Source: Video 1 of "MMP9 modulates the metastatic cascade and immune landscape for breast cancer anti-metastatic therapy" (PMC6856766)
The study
The authors use MMTV-PyMT mice, which develop mammary tumours, and SDS3, a monoclonal antibody directed against the activated forms of the matrix proteases MMP2 and MMP9. They follow where injected SDS3 goes and what it does to tumour and immune cells.

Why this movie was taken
It is part of the biodistribution work. A primary tumour in an MMTV-PyMT; ACTB-ECFP mouse (ECFP under the beta-actin promoter) was filmed by confocal microscopy 24 h after injection of fluorescent SDS3. Red is SDS3; blue is ECFP. The caption does not explain green or white. In related movies white is injected 10-kD dextran and green is anti-Gr1 antibody; the authors also used a c-fms-EGFP myeloid reporter, so the identity of green here is unsure. Single panel. The printed clock runs from 0 to about 2 h 58 min 41 s over 132 frames (about 82 s apart if evenly spaced). Scale bar 80 µm.

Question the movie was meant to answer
Where is the SDS3 signal in the primary tumour a day after injection, and how do the labelled signals behave over time?

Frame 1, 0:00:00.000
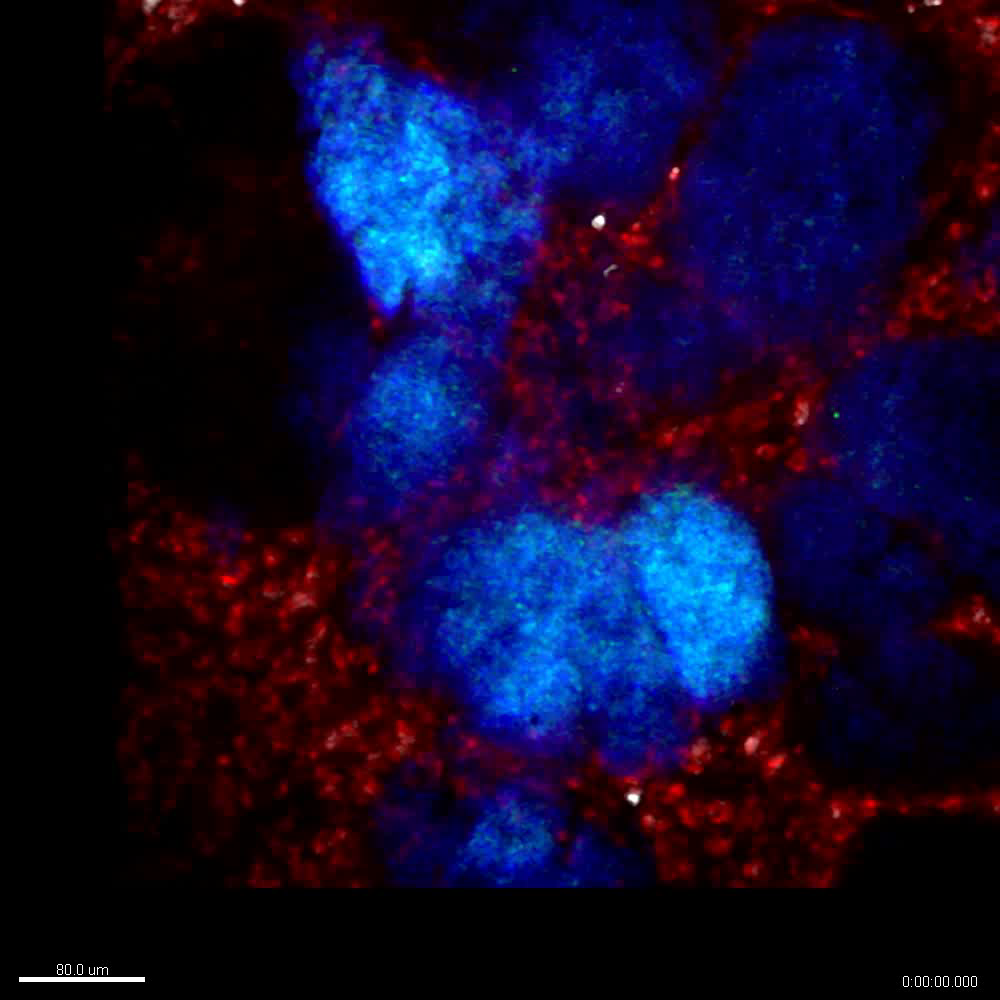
This is a living mammary carcinoma, in which PyMT-transformed epithelial cells grow as packed nests separated by stroma containing matrix, vessels, fibroblasts and infiltrating myeloid cells. In tumours generally, stromal and myeloid cells supply much of the MMP9, which is secreted as a latent proenzyme and, once activated, cleaves matrix and releases bound growth factors. SDS3 recognises activated MMP2/9, so the movie asks where the antibody is retained a day after leaving the blood, and whether the cells carrying it move.

At the start, SDS3 lies mainly in the stroma: it fills the broad areas around the nests and follows the thin septa between them, while the nest interiors are nearly free of it. The ECFP-expressing nests are roughly 100 µm or more across, so each contains many cells; their unequal brightness could reflect uneven transgene expression or depth. The SDS3 signal is granular, with clumps of several micrometres, which suggests antibody held on or inside stromal cells, probably phagocytes, although matrix-bound enzyme could contribute. Some clumps also carry the unexplained white label; if that is dextran, those cells are probably endocytic macrophages. The faint third signal within the brightest nests tracks ECFP and may be bleed-through, so it cannot identify myeloid cells there.

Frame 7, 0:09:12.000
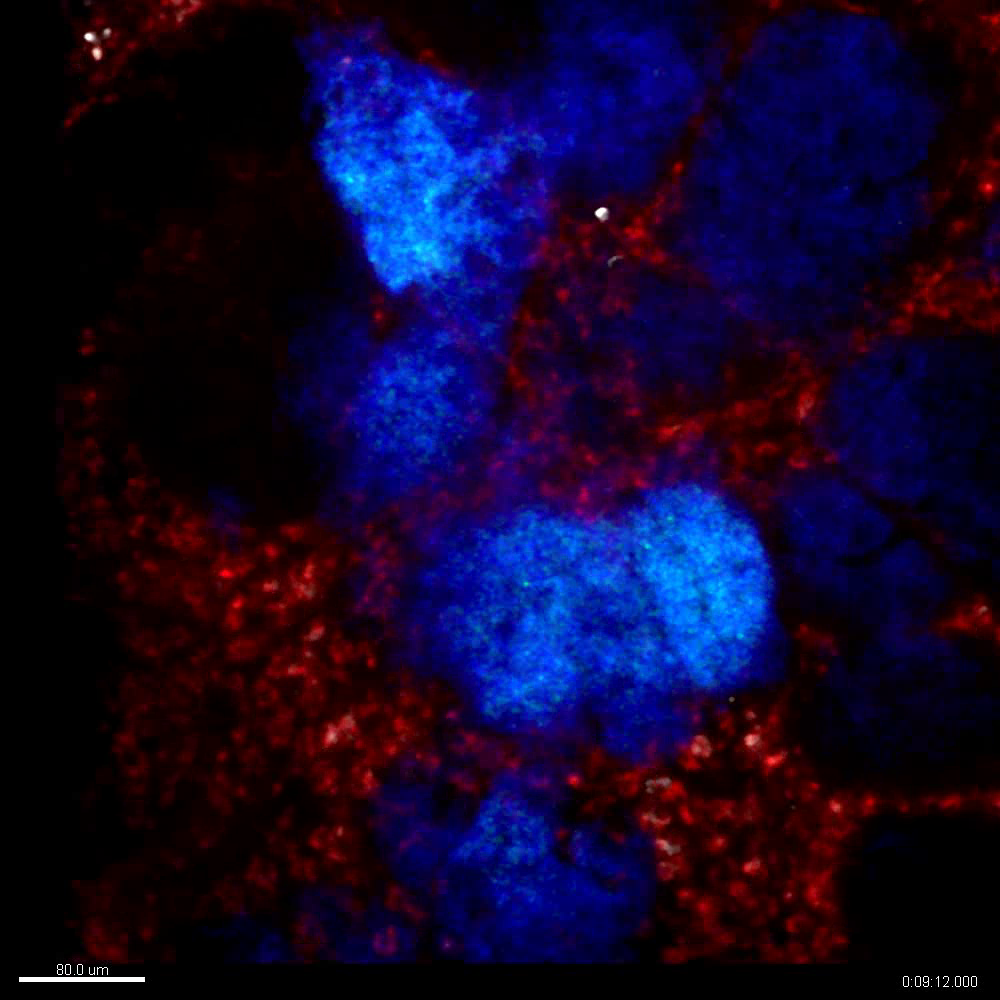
The tumour nests and SDS3-loaded stroma keep their places relative to one another over these nine minutes, while a small population of cells carrying the unidentified label turns over beside them. The tissue as a whole slid by roughly 40 µm and the view was realigned, so this stillness is relative; still, most SDS3 clumps stay with their neighbours around the ECFP nests, fitting antibody retained in resident cells or held on matrix rather than freely diffusing.

In the gap between two lower nests, one compact body 7 to 8 µm across, about leukocyte size, is present at the start, and within 69 s another sits about 25 µm away at the nest edge. One or two then stay nearly in place there from 4:36 to 8:03, touching at times, before the bright group is gone at 9:12. Pausing and leaving suggests leukocytes arresting and detaching in a vessel, or crawling out of the focal plane; no vessel marker settles this. Focus drift alone is less likely, since a similar bright body between the upper nests is still there at 9:12. These cells show little clear SDS3, so the earlier idea of dextran-filled macrophages may not suit them; anti-Gr1-labelled neutrophils or monocytes are a plausible alternative.

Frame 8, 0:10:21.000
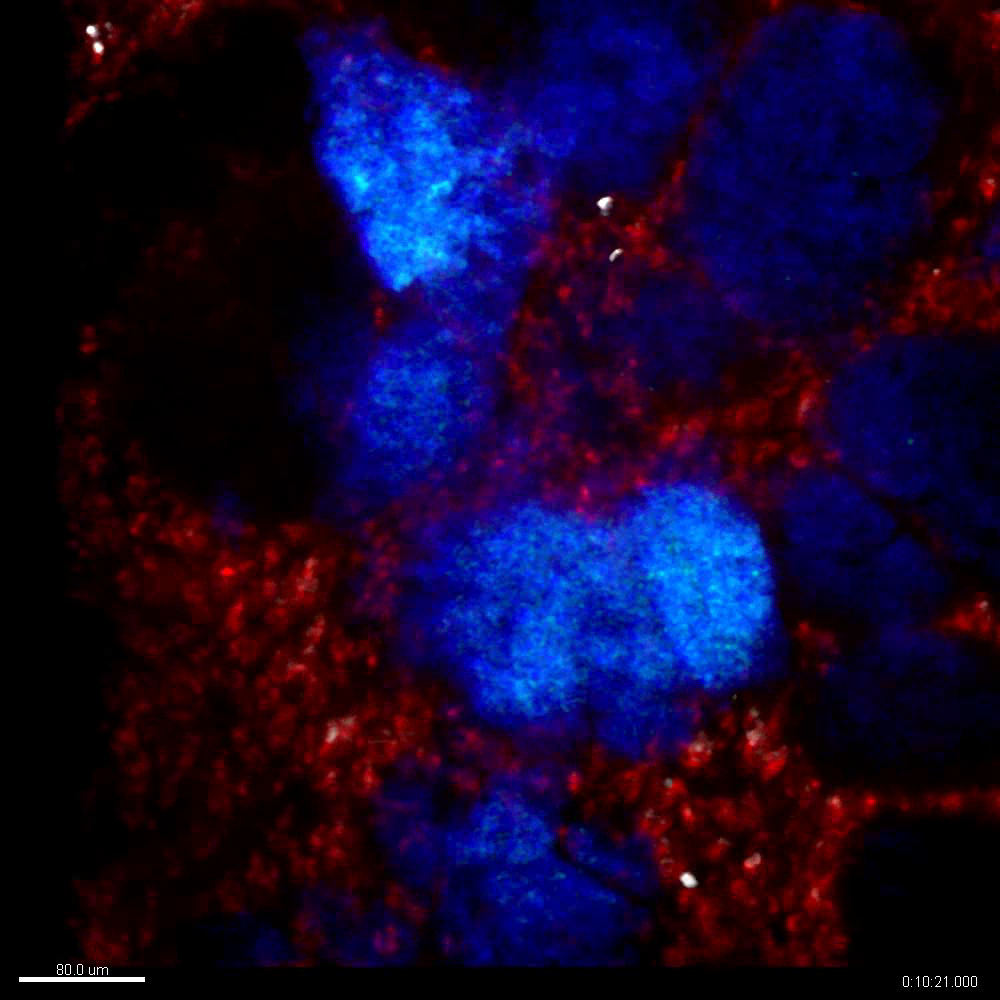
Label-bearing cells keep turning over in the stroma while the tumour nests and most SDS3-loaded clumps stay put. A compact body about 9 to 10 µm long, leukocyte-sized, now sits in the SDS3-rich stroma beside the lowest nest, where nothing that bright lay 69 s earlier. The fainter patches of the same label next to this nest have meanwhile rearranged. If the body came from the nearest of them, it covered roughly 25 µm, about 20 µm/min, which is fast for crawling; neutrophils in inflamed muscle venules averaged about 10 µm/min (PMC4007766). Delivery by blood flow followed by arrest, or entry from another depth, therefore seems at least as likely. A dark cleft without ECFP or SDS3 looks sharper across the lowest nest; it could be a boundary between tumour lobes or an unlabelled vessel, brought out by a slight focal shift.

Between the upper nests, the persistent body appears about 6 µm displaced, but a small crescent of the same label some 30 µm away is displaced equally and in the same direction. Two separate objects moving in step suggest brief tissue motion, perhaps breathing, caught in this label but not in the SDS3 image, rather than crawling; that body therefore still counts as resting. The new body shows no obvious SDS3, so most retained antibody still appears to belong to the stationary stroma.

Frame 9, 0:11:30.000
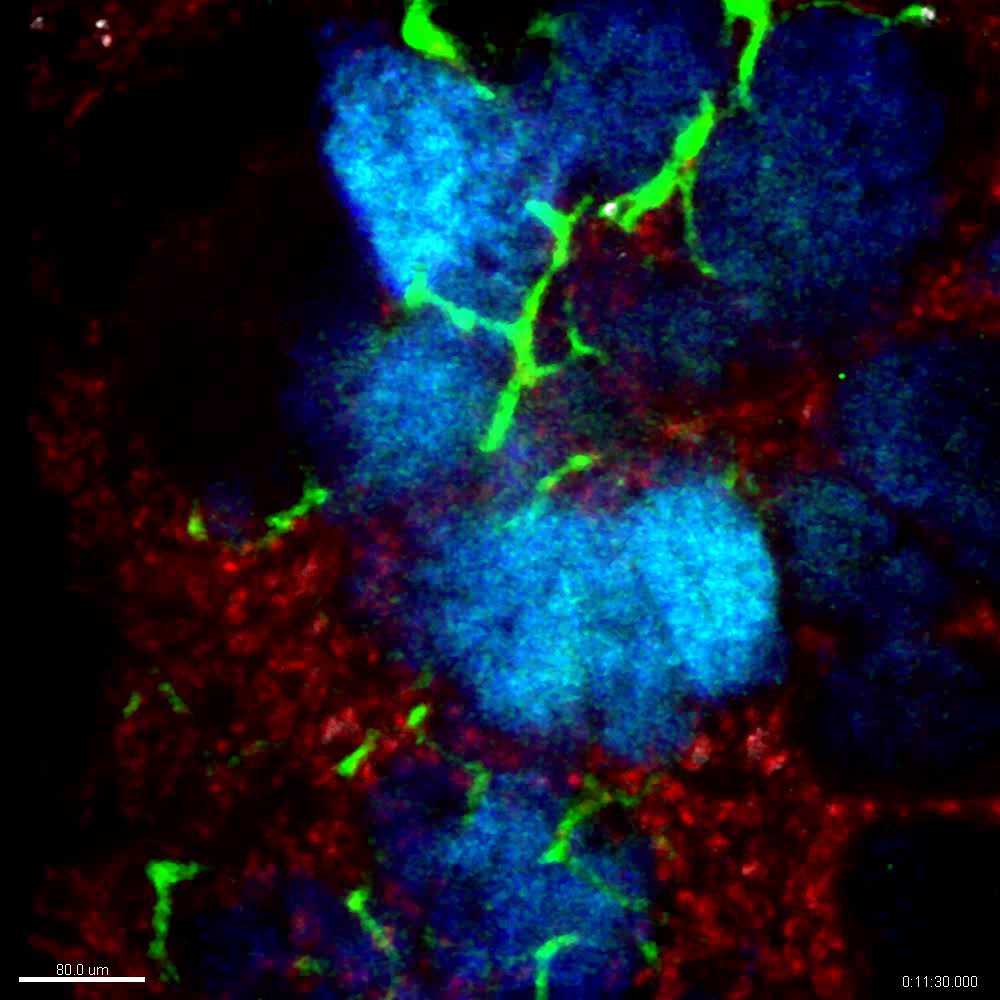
Blood-borne tracer has just reached the tumour circulation. Within 69 s a continuous, branching network lights up between and along the ECFP nests, and in places across them, where no such signal lay before. Migrating cells or switched-on EGFP could not build connected tubes this fast, so this third signal is most likely something dissolved in plasma and given during imaging, such as dextran or a freshly injected antibody. The tubes, mostly about 6 to 20 µm wide, fit capillaries and small venules of irregular calibre. The SDS3 pattern jumps more in this step than in any other, as if the preparation was disturbed, but its main features remain, so refocusing alone does not explain the network. The hazier rise within nests follows ECFP and may reflect changed detection.

Most SDS3 clumps lie outside these lumens, supporting antibody that has already left the blood. The dark cleft in the lowest nest now carries tracer, so it was a vessel, and the limb joining it runs through the gap where compact bodies paused during the first eight minutes. Those bodies were therefore probably leukocytes held inside this vessel. The persistent body between the upper nests abuts a vessel end. The body beside the lowest nest has gone, with no obvious filled vessel at its position, though the jump in view could hide it.

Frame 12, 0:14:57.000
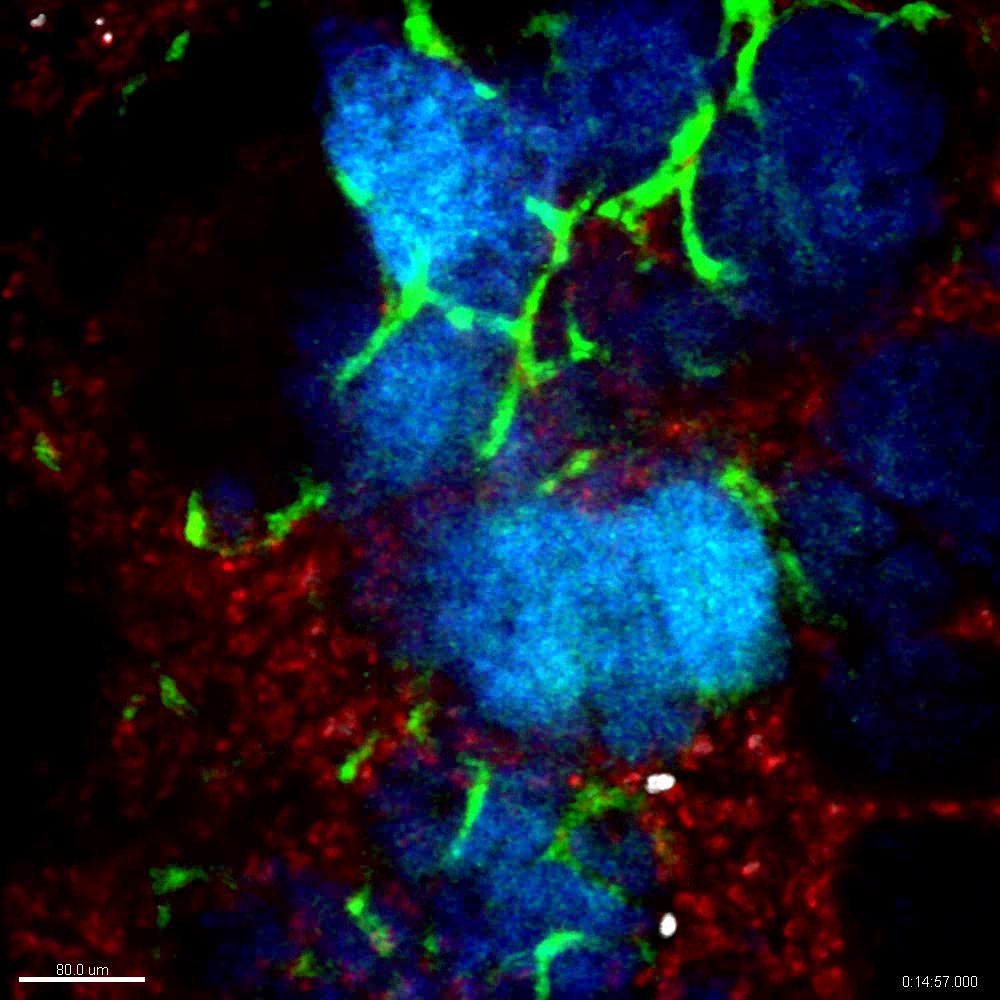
Tracer fills more of the tumour circulation and then levels off. By 12:39 a branch about 75 µm long runs along the margin of the second nest, and vessels on the far side of the central nest brighten; most tubes change little afterwards. Late-perfused branches in an irregular tumour bed would explain this, although a slight focal shift could contribute, since a few segments elsewhere fade.

Lumens stay sharply bounded for over three minutes, so little tracer visibly leaks. Small dextran behaves differently in the authors' own primary-tumour movie (Video 8), where 10-kD dextran first outlines the vessels and then hazes the surrounding stroma within about four minutes. That contrast favours a larger molecule here, such as high-molecular-weight dextran or an antibody.

The leukocyte-sized body at the vessel end has gone by 12:39, while two new groups appear beside the lowest nest. They hold position within a few micrometres through 14:57, one abutting a vessel end, consistent with arrested leukocytes; a third body between them shows only at 13:48. SDS3 clumps remain stromal and largely stationary.

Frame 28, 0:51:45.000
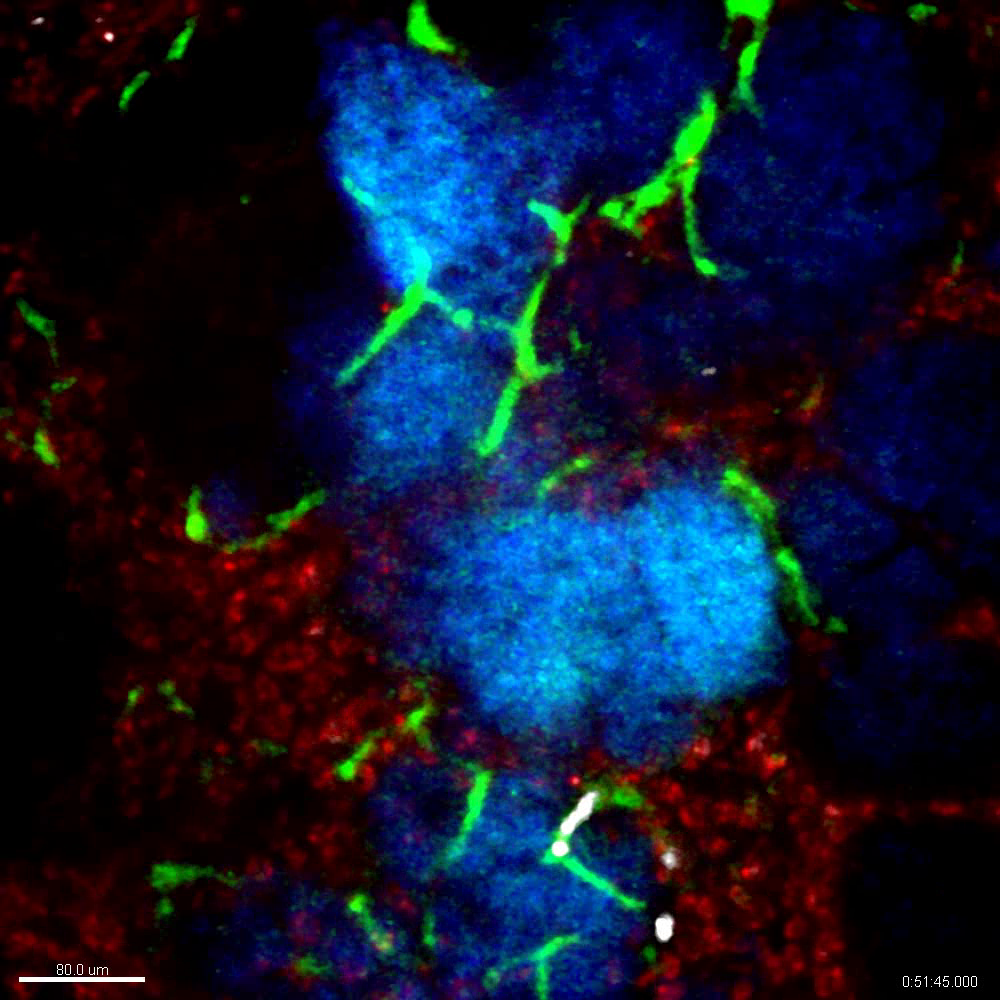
Leukocyte-sized labelled cells lodge inside a small tumour vessel, and they take it over in one step. From 20:42 to 31:03 a clump sits at the upper end of the branch curving around the lower nest; at 32:12 labelled bodies fill that limb down to its fork, as a column 40 to 45 µm long and one cell wide that holds until 51:45. If this is the same clump, its front advanced more than 30 µm in 69 s, faster than the roughly 10 µm/min of neutrophils crawling in inflamed venules (PMC4007766), so plasma probably pushed it into the narrow lumen. In the same step tracer in the branch beyond the fork brightens sharply while the SDS3 stroma alongside keeps its pattern. A plug that admits plasma but holds back blood cells could do this, though that is a guess and filling does not prove flow. Gr1-positive neutrophils or monocytes are plausible; a platelet or tumour-cell plug remains possible. Another group beside the lowest nest barely moves throughout.

Vessel walls stay sharp 40 minutes after tracer arrival, arguing further against small dextran. By the end tracer is faintly rising in a few clumps of the stroma beside this nest that already held SDS3. SDS3 remains granular and stromal, and the lodged cells show no clear excess of it.

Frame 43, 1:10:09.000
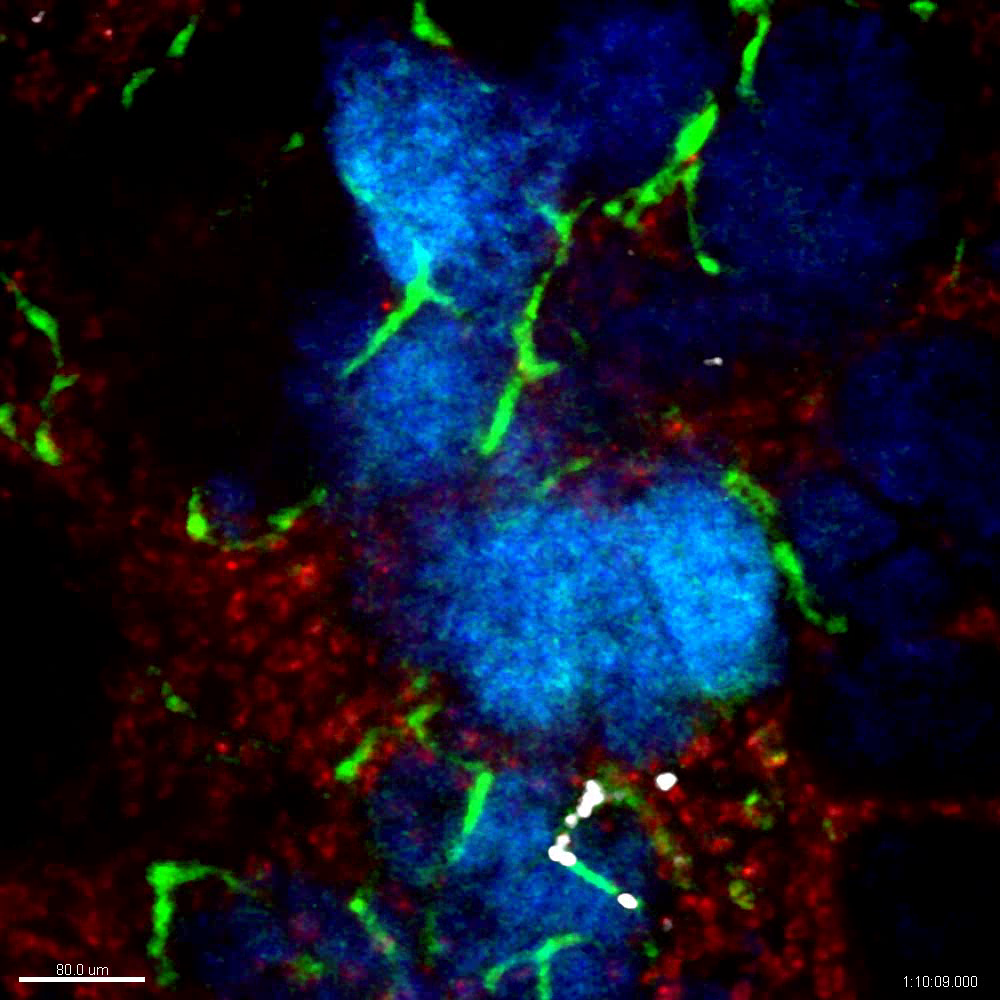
The single-file column in the small vessel was made of separable cells, so it was not a fixed plug. At 55:12 more bodies gather beyond its upper end. The column still fills the limb at 58:39, but by 59:48 it has split into one group at the upper end and another at the fork, where bodies remain at 1:10:09. In that same step two bodies appear near the end of the other branch and its tracer drops to about a quarter, then recovers by 1:08: cells entering the branch probably displaced or shut off the plasma there. From 1:03 one body moves about 21 µm outward along this branch in 7 minutes, through successive positions. About 3 µm/min suits leukocytes crawling on endothelium better than free flow. The long-lived group beside the nest had left its position by 56:21, before the column broke up.

The thin capillary bridging the upper nests loses its bright bead and fades, perhaps through reduced filling; depth drift is equally plausible. Beside the lowest nest, tracer climbs steadily in a few stromal clumps that were rich in SDS3 before any tracer arrived. Local leakage and phagocytic uptake explain a gradual rise at such sites better than a vessel drifting into focus. Most SDS3 stays put.

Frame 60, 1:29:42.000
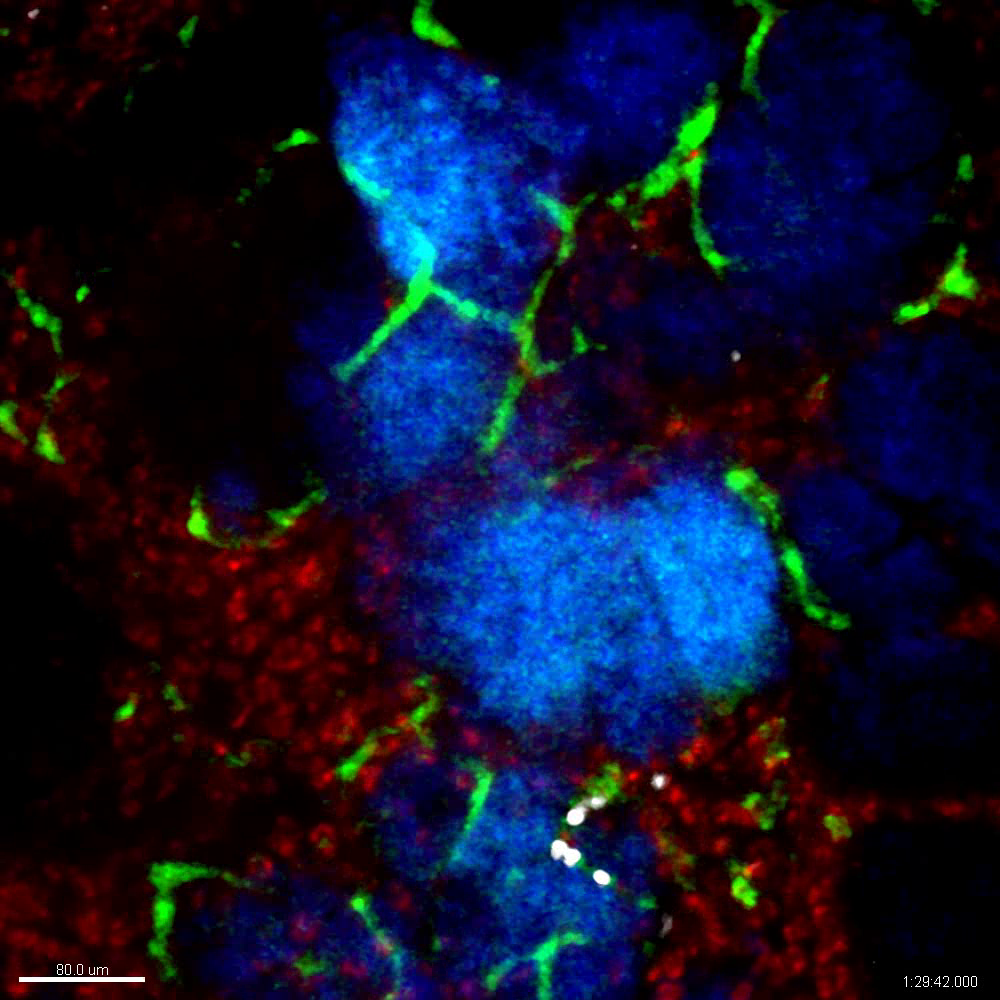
Labelled leukocyte-sized cells keep passing through the small vessel around the lower nest, and the file is loosening. Beyond the fork, one body covers about 32 µm of the branch between 1:12 and 1:17, near 7 µm/min, then slows, moving about 17 µm outward to its exit by 1:26, stretched and near 2 µm/min, and is gone by 1:29:42. A second body leaves the fork from about 1:23 and now sits partway down the branch. Steady outward steps at these speeds fit crawling along endothelium, with hesitation at the exit, though slow pushing by plasma is possible. Tracer in the branch dims again as cells enter it, so each cell probably fills much of the narrow lumen. Cells still occupy the fork and upper end.

The thin capillary bridging the upper nests is continuous again by 1:17 and stays so, making its earlier fading reversible: either intermittent perfusion or depth drift. In the SDS3-rich stroma beside the right-hand nest a vessel not seen before fills between about 1:16 and 1:22, with the same two explanations. Near the lowest nest, tracer in the SDS3-rich clumps about doubles, while much of the vessel network is slowly fading; that favours leakage and phagocytic uptake. Most SDS3 remains stationary.

